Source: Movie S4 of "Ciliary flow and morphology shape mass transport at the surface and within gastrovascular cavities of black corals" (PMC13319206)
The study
The authors compare two black corals (antipatharians) collected off Gran Canaria, the whip-like Stichopathes sp. and the branched Antipathella wollastoni. They image water movement and measure oxygen around living fragments, to ask how colony shape and the beating cilia on the tissue affect exchange with seawater.

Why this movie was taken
It is part of the close-up description of flow next to the tissue of Stichopathes sp. A living fragment sits in a small flow chamber of seawater seeded with non-motile, neutrally buoyant, autofluorescent Nannochloropsis microalgae (2-3 µm), lit by a thin 450 nm laser sheet. Bright dots are these tracers; grey relief shapes are coral surfaces. Particle tracking velocimetry adds lines showing recent particle paths; their colour presumably gives speed, but no colour key is visible in the frames supplied. Single panel. No inhibitor is mentioned for this movie; whether the pump was running is not stated. High-magnification recordings covered about 5 x 5 mm at 38 or 76 frames per second; the exact values here are not given, and no clock or scale bar is visible in those frames.

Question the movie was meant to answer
How do particles move near the coral surface, along what paths, and how does their speed vary from place to place?

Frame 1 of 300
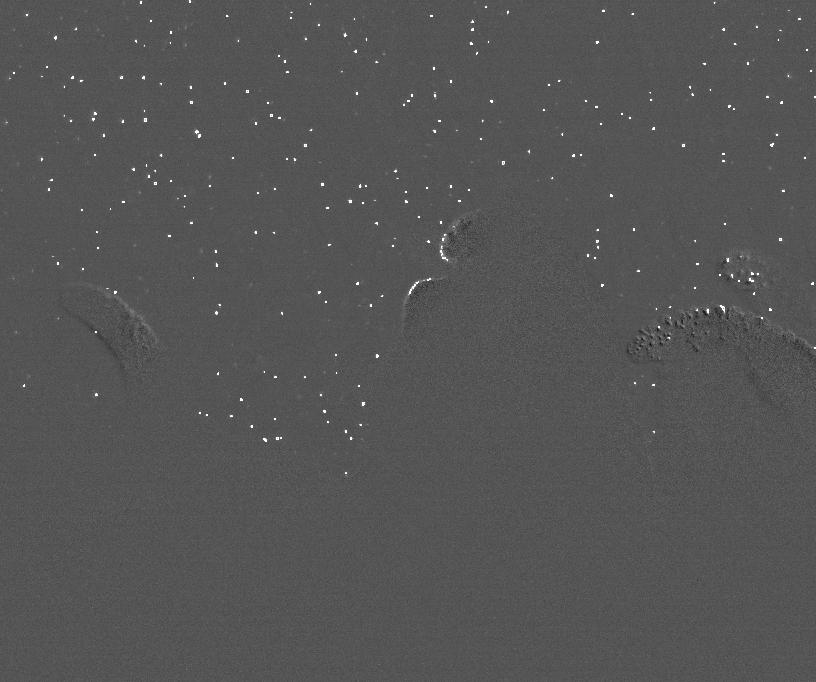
The living surface of a Stichopathes polyp meets seawater here. Black coral polyps carry six tentacles, which do not fully retract, around a mouth, and their epidermis is ciliated. Beating cilia drag the adjacent water along the tissue. That can stir the thin layer through which oxygen must otherwise diffuse, and can bring in particles or clear them away. Ambient flow and the polyp's own relief also shape these currents, so the experiment uses drifting microalgae to ask where water moves along the tissue and how fast.

The coral shows as several projections: a smooth curved one, probably a tentacle, a central two-lobed mound whose identity I can't settle (oral cone or tentacle bases), and an arched, knobbly one, also probably a tentacle. Its bumps would fit the clustered stinging-cell batteries of antipatharian tentacles. The water above holds well-scattered algae, which also reach into the gap between the smooth projection and the mound, so seawater has access between the polyp's parts. Few algae appear below, where tissue probably fills or shades the light sheet, so their absence is not evidence of still water. No paths are drawn yet, so neither ciliary activity nor flow direction can be judged from this frame.

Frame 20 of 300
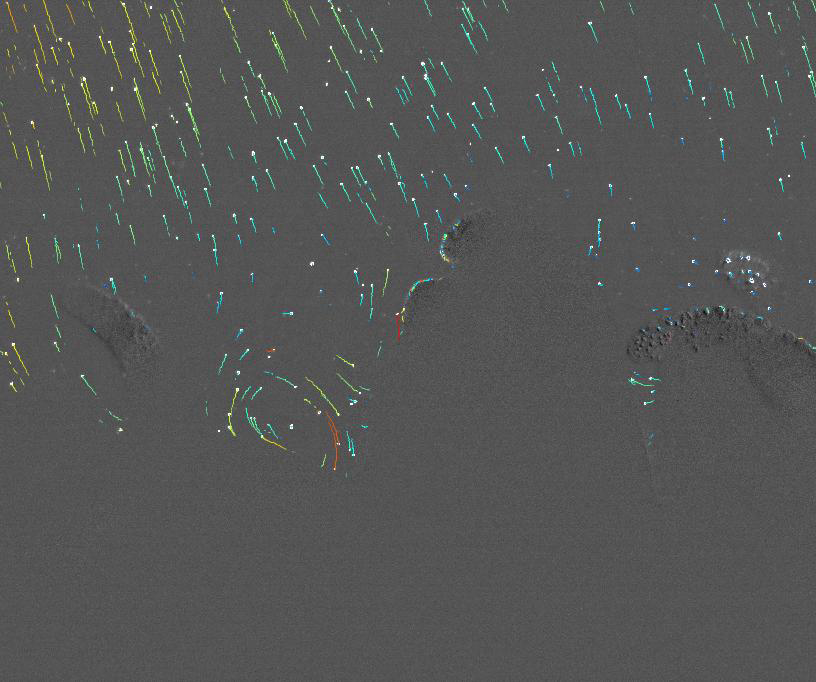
The polyp is now seen to have water circulating in its recess between the smooth projection and the mound. Algae there travel round a closed loop, rising on the side nearer the smooth projection, crossing toward the mound and descending beside it, while the loop's centre barely moves. The descending limb is among the fastest flow in view, and a tracer climbs quickly along the mound's flank just above. Water over the recess is slow, so passing flow is unlikely to be spinning the eddy from outside, and the projections make no visible sweep, so tentacle movement isn't driving it. Ciliary beating on the walls is the likeliest motor, though cilia aren't resolved.

Farther out, algae drift obliquely away from the polyp on nearly parallel paths, faster with distance on the smooth projection's side and slowest above the knobbly one. Pumping or a larger ciliary circulation could produce this. The eddy probably mixes water inside the recess, but how much it exchanges with outside water isn't shown. Tracks fixed along tissue edges are probably tracking artefacts, not flow.

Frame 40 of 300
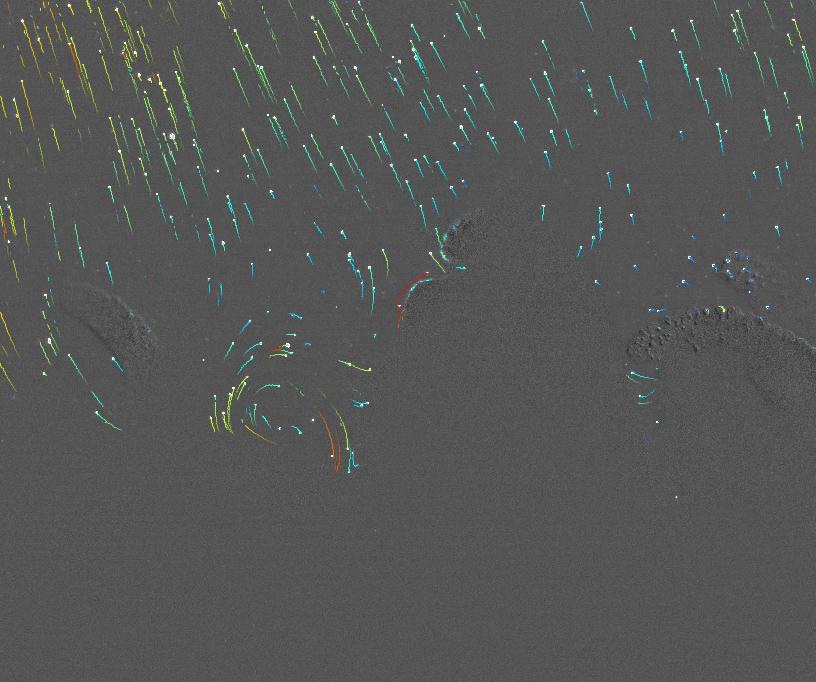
The polyp surface now looks more like an active driver of flow. Over 20 frames, a tracer has climbed the mound's flank, following its curve closely toward the notch between the lobes. It travels more than twice as fast as algae slightly farther out, whereas friction would make passively passing water slowest at the wall. That favours ciliary beating on the mound's epidermis, although one fast track in a single light sheet is thin evidence. The notch itself exchanges water: one alga comes out of it along the upper lobe while another, deeper, moves on inward.

The eddy persists with the same sense of rotation, so it is sustained at least over this interval. At the top of the recess, algae cross toward the mound, where water seems to part: some descends in the eddy and some climbs the flank. Cilia beating in different directions could do this, as could the recess's geometry. Between the fast descending limb and the mound, tracers are slower and hook sharply, so the driving wall there isn't identified.

Outside the smooth projection, algae rise past its base to join the outward drift. That drift is essentially unchanged.

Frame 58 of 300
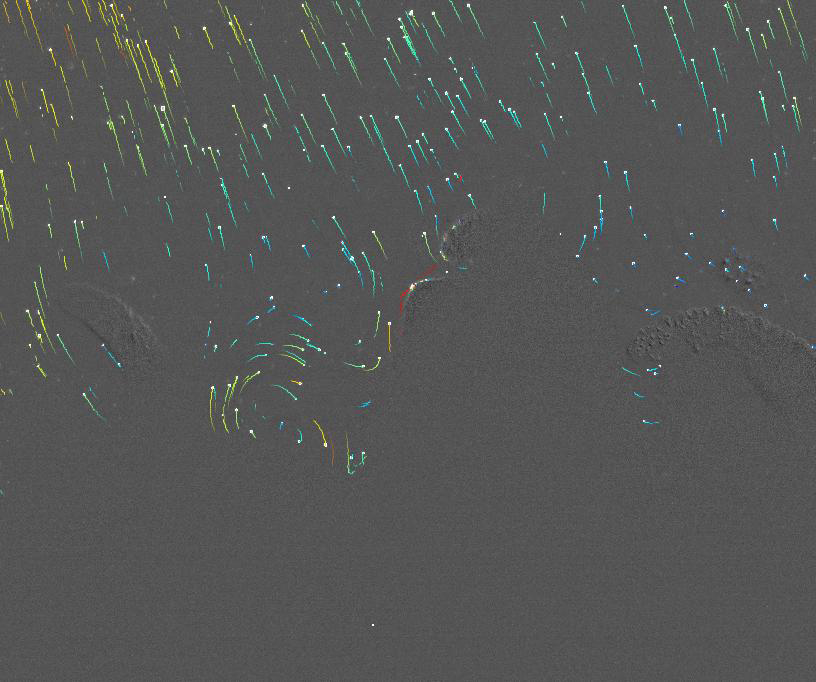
The mound's flank keeps pulling water from the mouth of the recess and carrying it upward. A tracer that was crossing toward the mound has now turned up to follow it. Another, closer to the tissue, rises faster, and higher still a tracer climbs quickly toward the notch along the route of the earlier one. This repeat strengthens the case for upward-beating epidermal cilia, since passive flow should slow beside tissue. It also directly supports the climbing branch of the suggested parting.

The eddy keeps turning, with several algae crossing its top together. Deep beside the mound, a slow tracer hooks upward next to the descending limb. If mound cilia beat upward there too, they would oppose that limb, so the eddy's motor may lie on another wall, perhaps toward the smooth projection, or below or outside the light sheet. The oblique outer drift is little changed. The coral makes no sweep, though the gradual weakening of its relief suggests the tissue is shifting very slowly. The near-surface pattern looks steady over this interval.

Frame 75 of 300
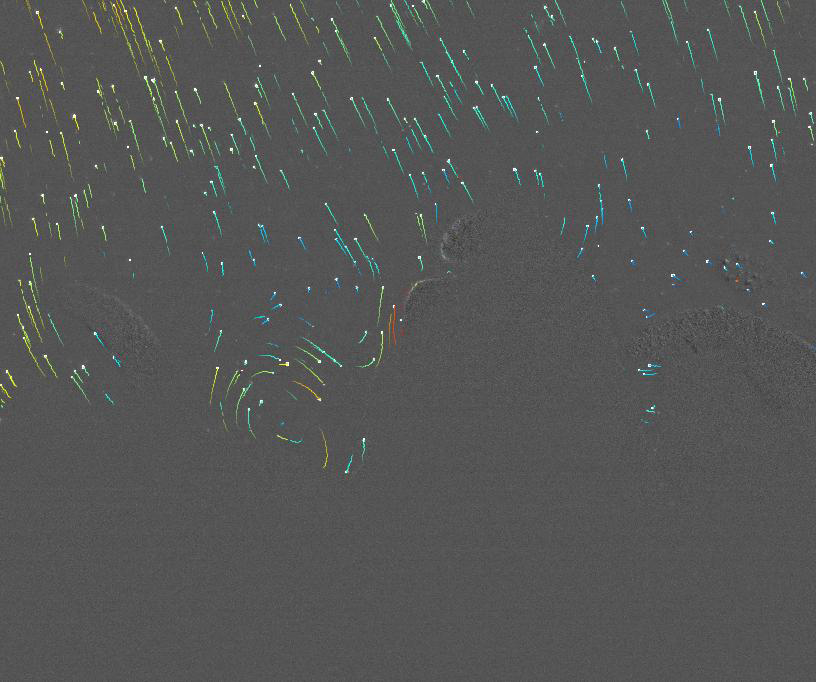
The mound's epidermis keeps driving water upward, with the clearest evidence yet of a speed gradient. Algae climb its lower flank almost abreast; going by the tracks' speed coding, those nearest the tissue are fastest. The one that had just turned up from the recess has moved onto this route, following another slightly slower than the wall stream. Friction alone would give the opposite gradient, so upward-beating cilia remain the best explanation, though no beat is seen.

The smooth projection looks different. An alga beside its outer edge creeps along at roughly half the speed of those farther out, as expected where drag dominates. Ciliary drive may be weaker there, or the projection may lie partly outside the light sheet.

The eddy still turns around a nearly motionless centre. Deep beside the mound, one alga slowly rises while its neighbour on the eddy side sinks, which supports the earlier idea that the mound opposes the descending limb rather than powering it. The outer drift is essentially unchanged.

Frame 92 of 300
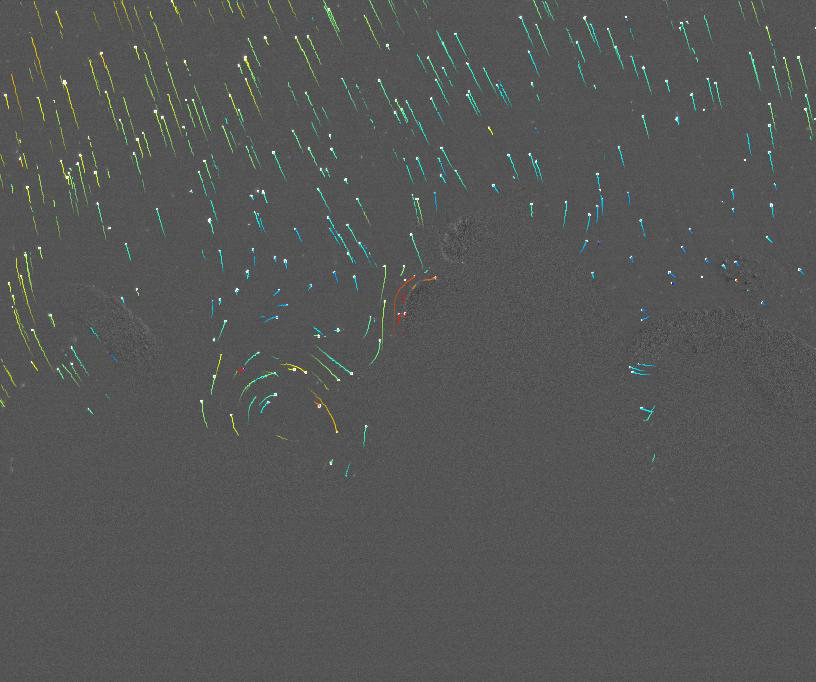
The polyp's mound now carries its fast surface stream around the shoulder and into the notch between the lobes. The wall-hugging algae bend with the tissue there, while those slightly farther out rise more slowly and nearly straight toward the outer drift. New algae follow at the foot of the fast route, so the flank is resupplied. Cilia beating along the curved epidermis probably keep this layer moving fast as it turns. An alga left the notch earlier, but whether these entrants will follow it, stay inside or leave the light sheet isn't resolved.

The knobbly projection shows no comparable jet: a few algae beside its flank move slowly sideways, apparently toward the mound. Ciliary drive may therefore vary across the polyp, or that surface may be poorly sampled. The two algae beside the smooth projection keep advancing at roughly a third to a half of the speed of those farther out until one is lost from view, which supports drag dominating there.

The eddy and oblique outer drift are essentially unchanged.

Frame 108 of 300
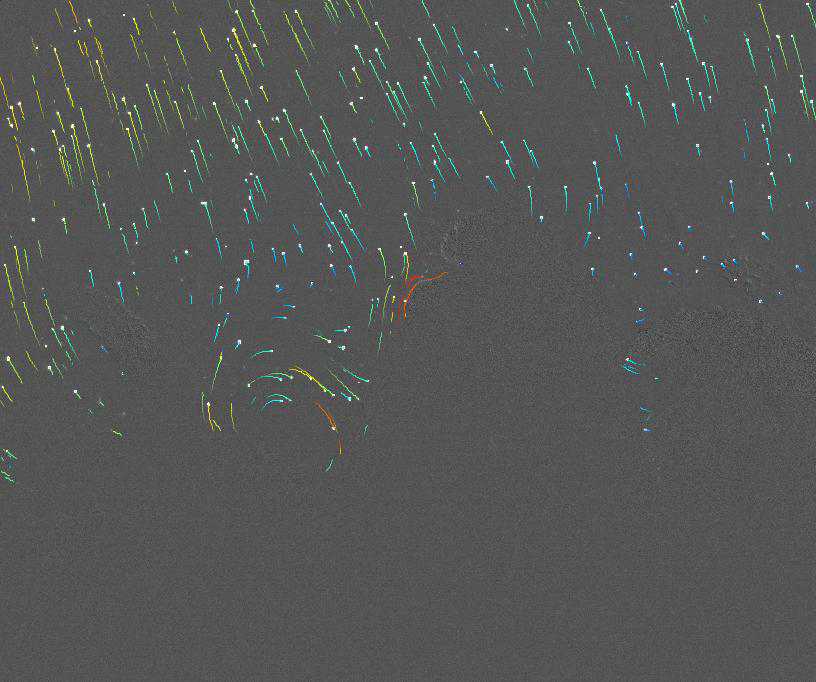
The polyp keeps feeding water onto the mound's flank. One of the two algae seen low on the fast route has apparently reached the turn into the notch, with another following behind. Algae slightly farther out keep rising into the outer drift, so only the layer closest to the epidermis bends inward. That again fits a thin ciliary stream. The path into the notch lengthens little, so slowing, retention and escape from the light sheet all remain possible.

The smooth projection contrasts with this. Two algae just beyond its tip move outward slowly, while those farther out pass faster. Together with the slow algae beside its edge, this supports the idea that drag outweighs ciliary drive there. A few algae also appear lower, outside its base, hinting that the outer drift draws water from deeper along the colony, though these tracks are short and jagged.

The eddy and the slow flow toward the mound beside the knobbly projection persist.

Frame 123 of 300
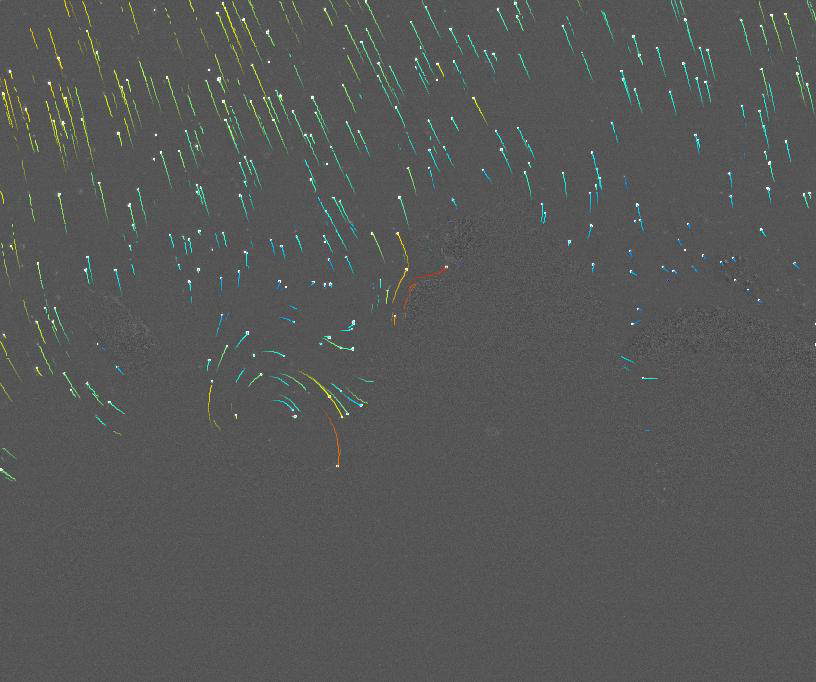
The mound's surface current delivers an alga all the way into the notch between the lobes. It rounded the shoulder fast, staying close to the tissue, then seems to advance only slightly in the last frames. Ciliary drive may weaken there, or the water may slow as it turns, perhaps out of the light sheet; capture isn't shown.

In the recess, water on the eddy's descending limb moves fastest low down. One alga sinks steadily past the level of the eddy's centre, outpacing those crossing the top and those rising opposite. That places the motor more plausibly deep on the mound side or below than on the smooth projection's wall, as I suggested earlier, although narrowing of the stream could also speed it up.

Outside the smooth projection's base, algae now trace longer paths upward and outward, strengthening the hint that the drift draws on deeper water. Closer to the tissue, algae barely creep, consistent with drag outweighing ciliary drive there. Beside the knobbly projection, an alga again drifts slowly toward the mound.

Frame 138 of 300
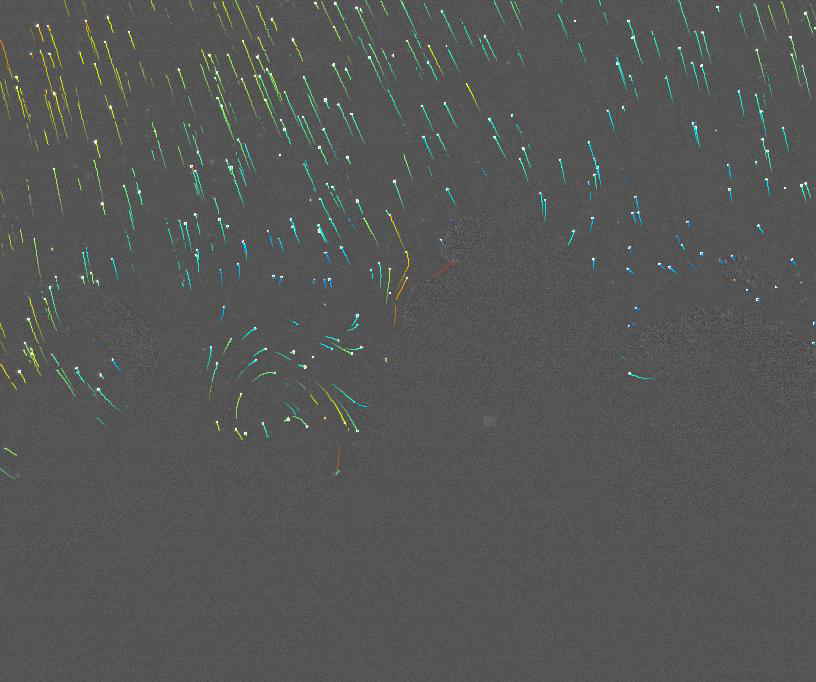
The polyp's mound is still propelling water along its flank, but not all of that stream enters the notch. Two algae, one behind the other, round the shoulder and veer outward to join the drift, while the earlier one that went into the notch advances only slightly before its track fades. Cilia could therefore feed two routes: a thin layer following the epidermis inward, and slightly more distant water peeling away.

In the recess, the fast sinking alga keeps its speed for another two frames, then vanishes, leaving a lingering trail. The lack of slowing argues against capture on tissue or in mucus and favours its leaving the light sheet or entering shadow. Its return round the base isn't seen, which weakens its use for locating the motor. Other algae appear low on the side nearer the smooth projection and rise, so the eddy itself persists, supplied from below or from outside the light sheet.

The tissue relief has nearly disappeared. This is probably a display effect of tissue now close to its average position, not loss of the surface. Beside the knobbly projection, slow movement toward the mound continues, and the outer drift looks essentially steady.

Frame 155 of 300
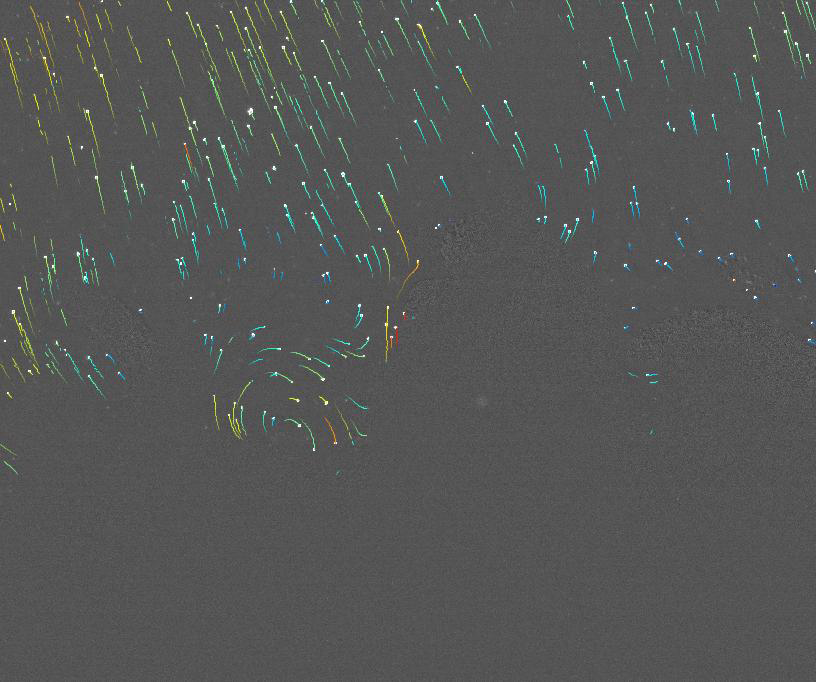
The mound's epidermis keeps renewing its surface stream: a fresh group of algae climbs the lower flank, and those closest to the tissue are again fastest, moving about one and a half to two times as fast as those just outside. This repeats the gradient that friction alone cannot give, so upward-beating cilia remain the best explanation.

At the shoulder, the stream loses speed. The two algae that veered outward had slowed as they rounded the bend and now travel at a nearly steady pace into the drift, as expected when a thin, wall-driven jet loses momentum to surrounding water. The next one slows to less than half its flank speed at the notch entrance, then begins to turn outward behind them.

The eddy persists, its rising limb restocked with algae. Another alga descends quickly, separated from the mound by slower, hooking tracers. This again suggests the mound's wall isn't driving that limb. A second alga drifts toward the mound beside the knobbly projection; the outer flow is essentially unchanged.

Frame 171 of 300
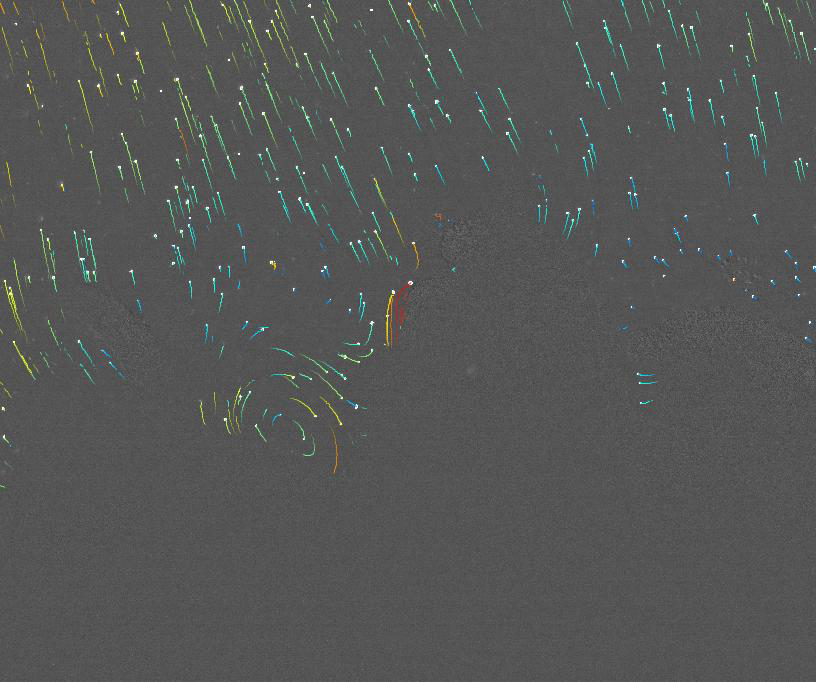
The mound's ciliary stream sheds more of its water at the shoulder. The alga that had slowed at the notch entrance has swung outward behind the two that left before it, keeping a steady, slower pace as it goes. Momentum may carry this water off the curved epidermis, or the outer drift may draw it away. Below, the fresh group climbs on, its wall-side members now at the shoulder and again faster than those just outside.

The eddy now shows some of its return path. A descending alga near its core hooks beneath the centre toward the smooth projection, so inner water recirculates. The fast outer alga sinks deeper and begins curving the same way, but its return isn't seen, leaving both the outer loop's closure and the motor unresolved.

Beside the knobbly projection, three algae now drift toward the mound. The outer flow remains steady.

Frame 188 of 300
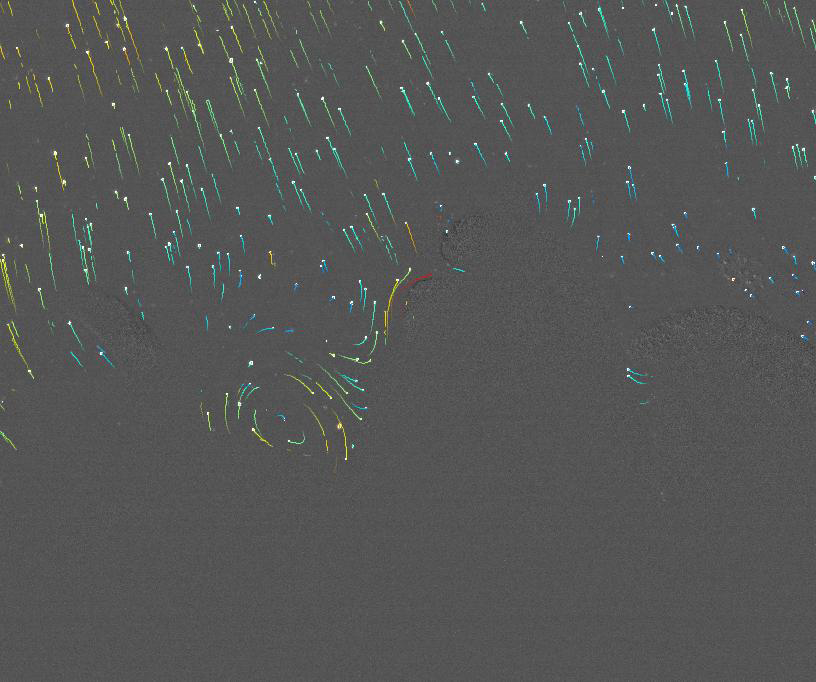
The mound's surface stream still splits at the shoulder, and distance from the epidermis seems to help decide which way an alga goes. The wall-side alga that had reached the turn bends tightly into the notch, while the one that swung outward before it continues into the drift. The tight route is therefore still in use. That alga has slowed to about half its flank speed but is still moving when it is lost at the entrance, and deeper inside another alga travels farther inward. Two slower algae just outside the tight route curve around the shoulder, their path not yet settled. Water from the recess mouth keeps turning up onto the flank, so the supply continues.

In the eddy, a second alga near the core hooks beneath the centre, supporting recirculation of inner water. The deep outer alga's track fades without a return, so the outer loop remains open to question.

Beside the knobbly projection, the leading algae drifting toward the mound now bend outward, perhaps deflected by tissue or joining the slow outer drift, which is otherwise unchanged.

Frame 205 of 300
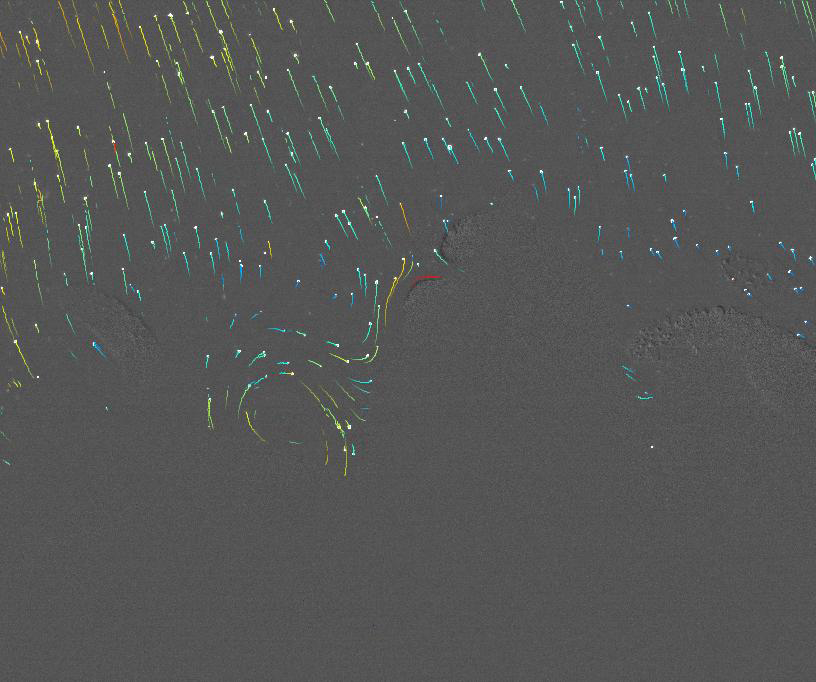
The mound's notch again shows a way out. As near the start of the movie, an alga from between the lobes moves outward along the upper lobe, so at least some water there isn't trapped. It isn't the alga that just entered, so a complete passage hasn't been followed. Another wall-side alga takes the tight route inward but is lost within a few frames, probably from the light sheet. The two slower algae whose route was unsettled at the shoulder have both veered outward. That fits a thin cilia-driven layer following the epidermis while water just beyond it joins the drift.

The eddy is restocked across its top by a cluster of algae moving toward the mound, and its sense of rotation holds. Another fast alga on its outermost descending limb goes deep and is lost without a visible return.

Beside the smooth projection, an alga creeps outward while those farther out run ahead, again consistent with drag dominating there. The outer flow is otherwise steady. The tissue relief has returned with its light and dark edges exchanged, so the projections have shifted slightly since the start, far too slowly to drive these currents.

